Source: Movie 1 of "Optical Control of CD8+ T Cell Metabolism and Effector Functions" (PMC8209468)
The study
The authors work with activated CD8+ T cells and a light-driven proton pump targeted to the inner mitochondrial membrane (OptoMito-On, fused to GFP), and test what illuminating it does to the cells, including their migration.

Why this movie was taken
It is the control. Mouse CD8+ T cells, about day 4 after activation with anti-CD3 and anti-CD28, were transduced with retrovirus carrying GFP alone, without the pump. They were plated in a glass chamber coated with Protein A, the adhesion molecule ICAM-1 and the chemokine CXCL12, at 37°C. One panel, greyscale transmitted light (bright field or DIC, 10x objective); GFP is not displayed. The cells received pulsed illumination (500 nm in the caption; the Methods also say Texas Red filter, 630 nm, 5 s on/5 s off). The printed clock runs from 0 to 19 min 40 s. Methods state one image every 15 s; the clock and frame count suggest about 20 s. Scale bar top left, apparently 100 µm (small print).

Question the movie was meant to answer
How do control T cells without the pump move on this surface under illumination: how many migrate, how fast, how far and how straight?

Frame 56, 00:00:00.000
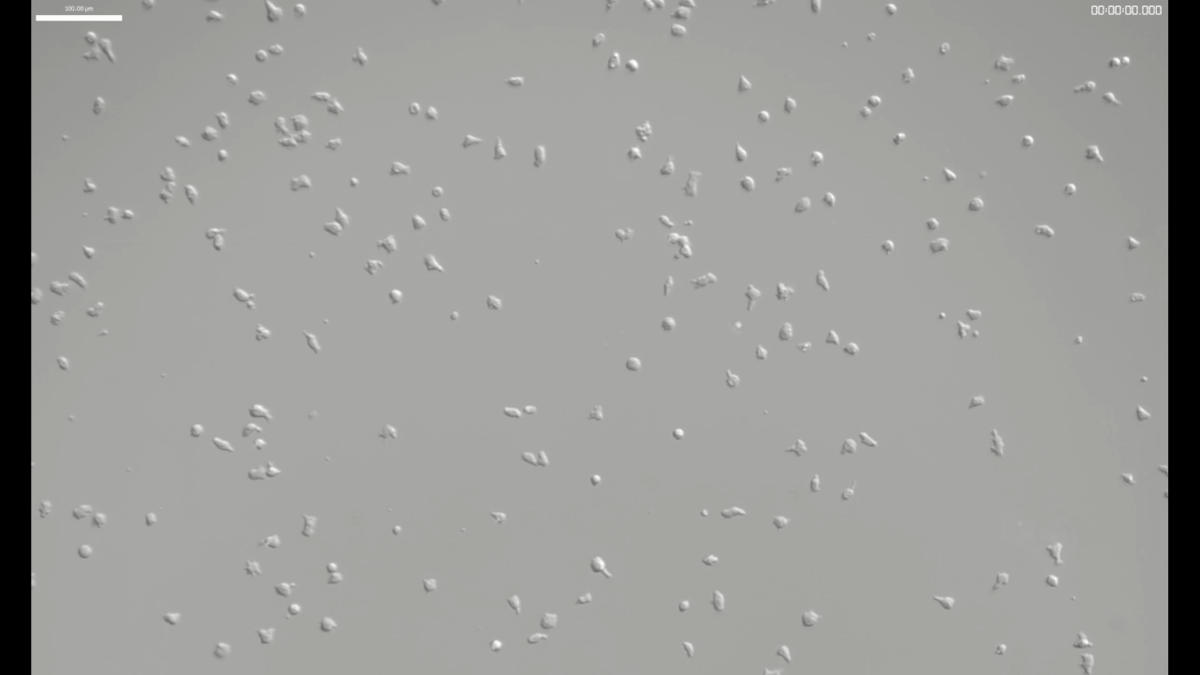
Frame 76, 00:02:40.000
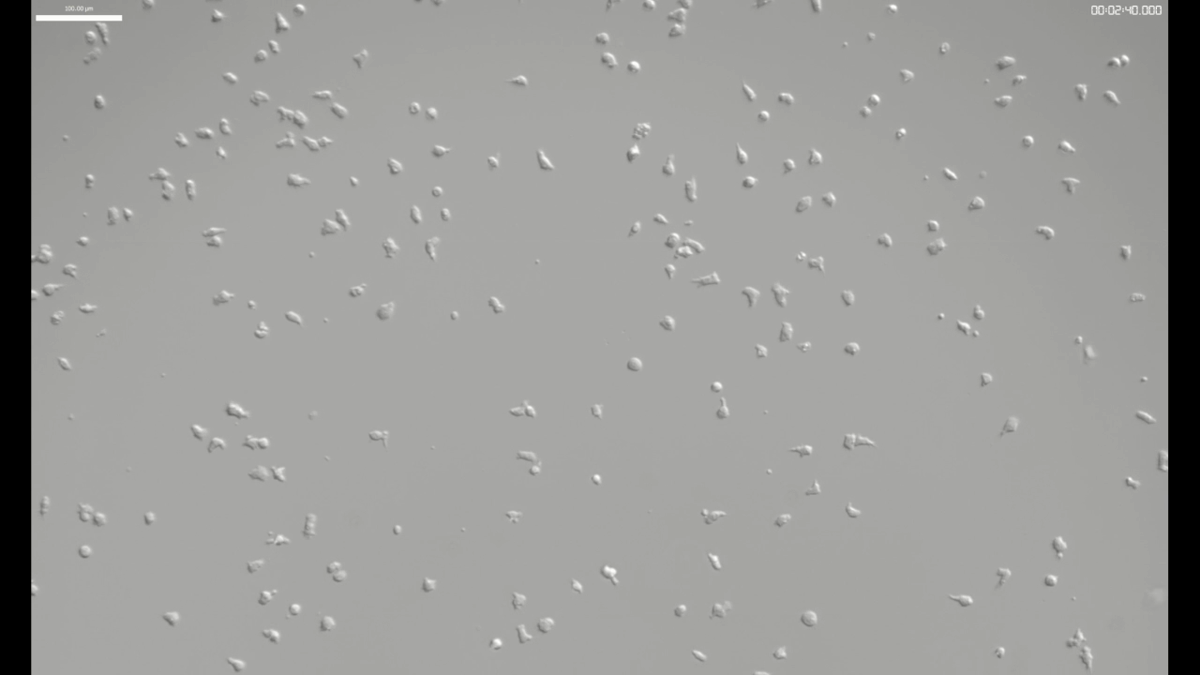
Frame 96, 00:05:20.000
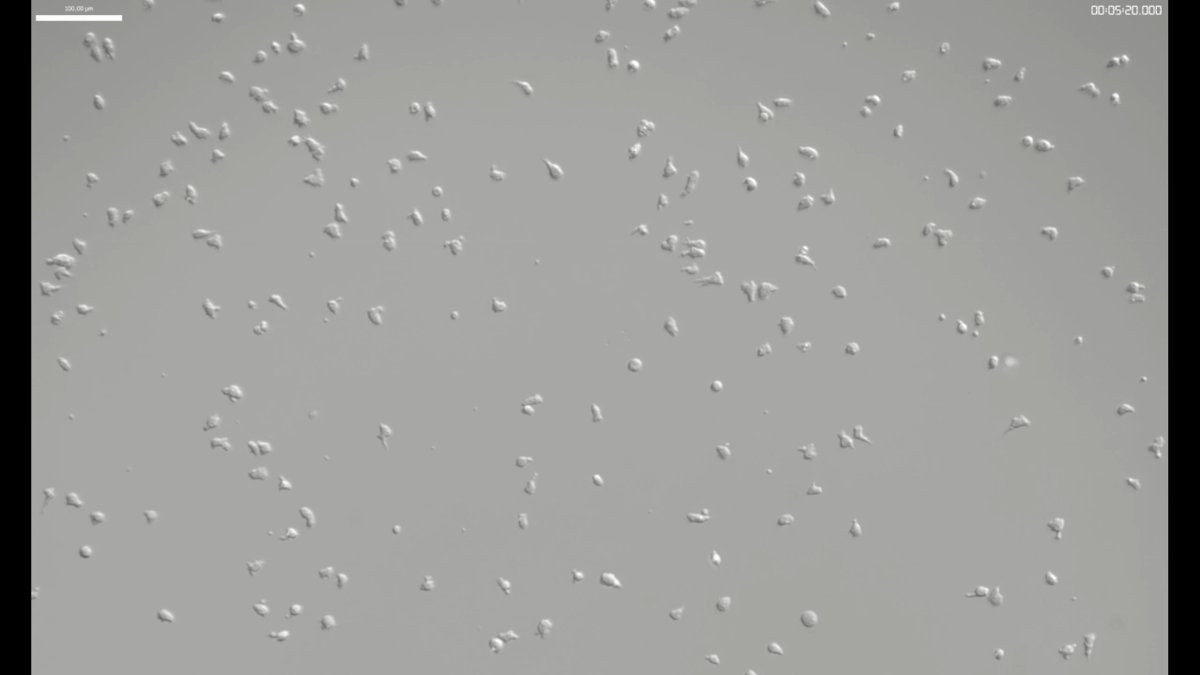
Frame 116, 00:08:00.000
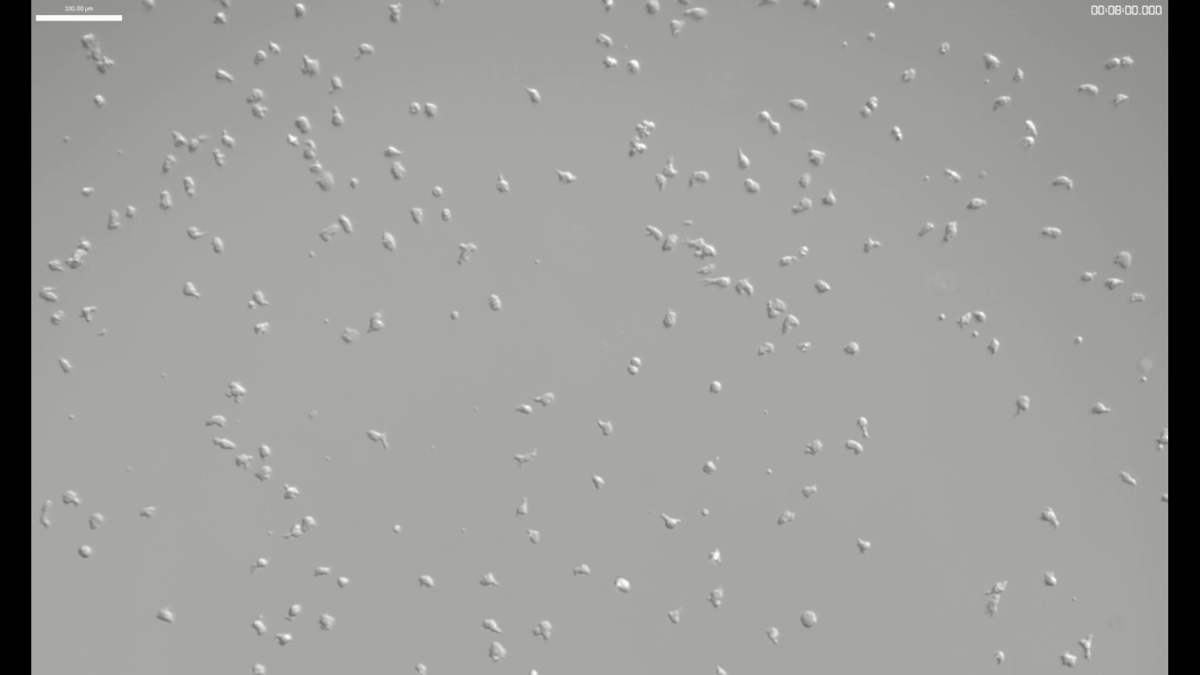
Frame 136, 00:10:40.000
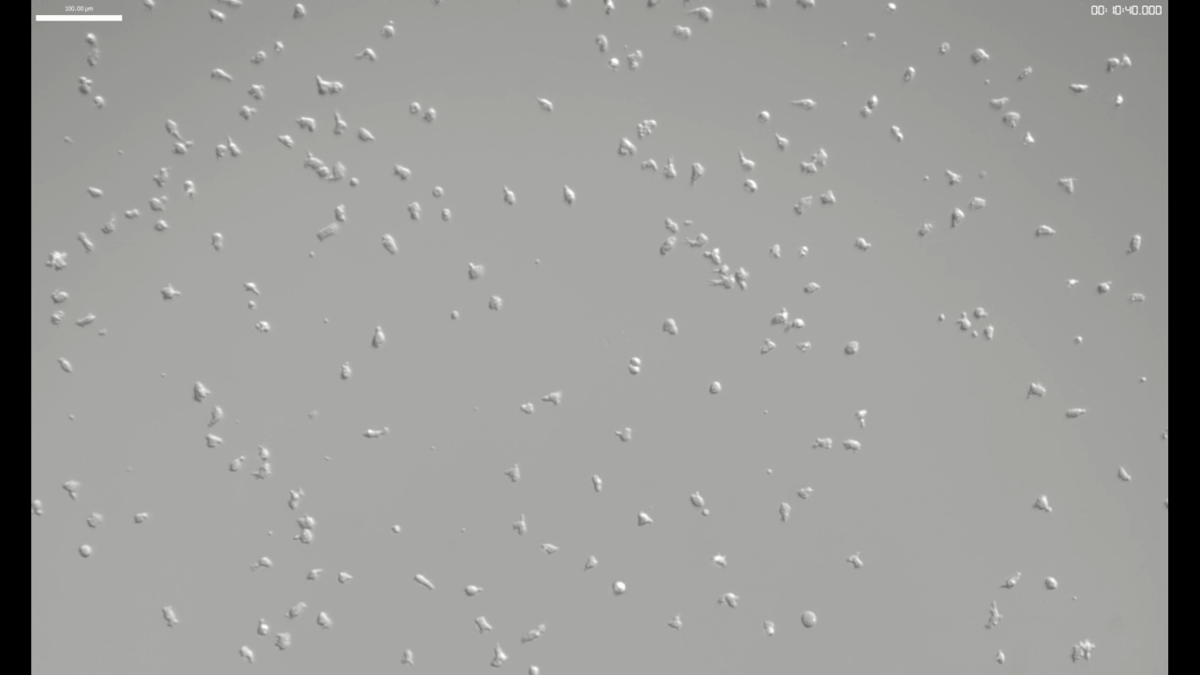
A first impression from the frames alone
Control cells without the pump become more motile during the recording. Earlier measurements in the notes show typical net travel per two minutes rising from about 4 to about 7 µm. The fraction moving more than 10 µm in 160 s rose from about 22% to about 39%, while small fixed bodies stayed put. The GFP-only control therefore has no stable baseline. Inference: maturing LFA-1/CXCL12 engagement, recovery from plating, warming or a pump-independent light effect could each cause it. A pump effect averaged over the movie would sit on top of this drift.

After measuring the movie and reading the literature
Control T cells grow more mobile during filming
In one 20-minute control film of T cells without the light-driven pump, the share of cells on the move rose from about 25% to 49%, and of 93 cells followed throughout 22 went from slow to fast against 4 the other way; why is untested.

First, what could not be tested: there is no dark control film, no temperature record and only one film per condition. The cause of what follows is therefore inference.

The film was meant to show how T cells without the pump crawl under illumination. I asked whether that control is steady. In this field it is not.

Among all tracked cells, the share covering more than 10 µm in 160 s rises from 25% to 49% (169 early and 167 late cells; rise 15 to 33 points). The first reader's figures (22% to 39%) have the right direction and are if anything low. The proposed refutation was that the rise would vanish in cells tracked from start to end. It does not: of 93 such cells, 22 went from below to above 10 µm and 4 went the other way. It is smaller there, however, and 28 of 48 slow starters stayed slow. The rise survives other detection settings, isolated cells only, every part of the field and a measure without tracking. Small fixed bodies stay put. Of nine slow-to-fast cells inspected by eye, about five are clean; the rest may be pairs or swaps.

More cells crawl. Whether crawling cells also speed up is unresolved: 41 early and 83 late movers differ by -2.2 to +4.7 µm.

The only other film, pump cells under light, repeats this partly. All cells rise from 62% to 73%, but start-to-end cells give 7 up and 6 down, so there a change in which cells are sampled could contribute. Pump cells are already far ahead in the first window (63% vs 21%); drift within the films does not create that difference. An apparent closing of the gap failed bootstrapping.

The likeliest explanation is that the cells were still settling on ICAM-1 and CXCL12, or warming, despite at least 20 minutes at 37°C. The optics of the control chamber were also still shifting, a hint only. Light is possible: blue light raises T cell motility (PMC5171715), but that response falls off above 510 nm and should saturate within seconds at the stated power (inference).

The paper gives one value per track or film, without a time axis (Fig 5). My version of its 5-20 µm/min rule would score this control 31% early and 59% late. Side finding: the interval after 10:00 is about half length in both files.

This is a real but ordinary baseline drift in one control film. Matched settling and dark controls would decide its cause.

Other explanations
1. Pump-independent light effect, about 15%. For: blue light raised motility of activated CD8+ T cells (PMC5171715). Against: action spectrum falls off above 510 nm, and at the stated 0.75 mW/mm2 with half duty a blue half-maximal dose (232 mJ/cm2) takes about 6 s (my arithmetic), so a quick step rather than a ramp is expected. Wavelength stated inconsistently (500/630 nm). Untestable without dark cells.
2. Change in which cells are sampled (entry, exit, track loss), about 7% as the main cause in the control. For: same-cell rise is smaller than all-cell rise, and in Video 2 it largely vanishes. Against: 22 vs 4 crossings in start-to-end control cells; detected objects only 182 to 195.
3. Chance in one field, about 6%. One movie per condition; p values treat cells as independent.
4. Tracking, focus or contrast, about 5%. Against: threshold, link, isolation and track-free tests agree. For: contrast does rise and could inflate small steps and decorrelation; some recruits may be swaps.
5. Frame-interval change, about 2%. One short interval is real, but it is brief and the trend runs through both halves without offset.

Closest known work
Nearest: PMC5171715 (passages opened): blue light raises motility of activated CD8+ T cells on fibronectin, 4 min before/after, n = 5. Same: light-exposed T cells without a pump move more. Differs: before/after step, blue light, fibronectin. 
PMC3428288 (passages opened): activated human T cells on ICAM-1 held 2 h at 37°C before filming; 19% migrate; motile, tethered and arrested classes. Same: resting and crawling cells coexist. Differs: long settling, no time course in the passages read.
PMC2994845 (passages opened): T cells on ICAM-1 tracked 15-20 min, averaged; no drift in the passages read.
PMC4431811 (passages opened): dye, temperature and setup confound lymphocyte speed; not within-movie drift.
Left as new: only the measured drift in this control. Nine searches found no report of a rising moving share during such a recording, weak evidence because settling is rarely in an abstract.

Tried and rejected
My earlier claim that crawling cells do not accelerate was too strong: the confidence intervals are wide and the early-fast group is biased downward by selection (time-reversed, 35 late-fast cells had been 10.9 µm early). Withdrawn, with the argument against warming built on it. My earlier claim that the pump movie drifts alike is narrowed: start-to-end cells there give 7 up, 6 down.
Control catching up with pump cells: gap 42 to 24 points for single windows, but cell bootstrap change -12 (CI -25 to +1), and +10 (CI -9 to +31) for isolated cells; not claimed.
Two regimes at the short interval: no offset. First segmentation failed on Video 2 and its numbers are discarded. A check gave no output; rerun in a check. Clock 20 s vs stated 15 s not settled; it scales speeds, not the trend. Full hand tracking of lost cells was not done; only nine recruits were inspected by eye.

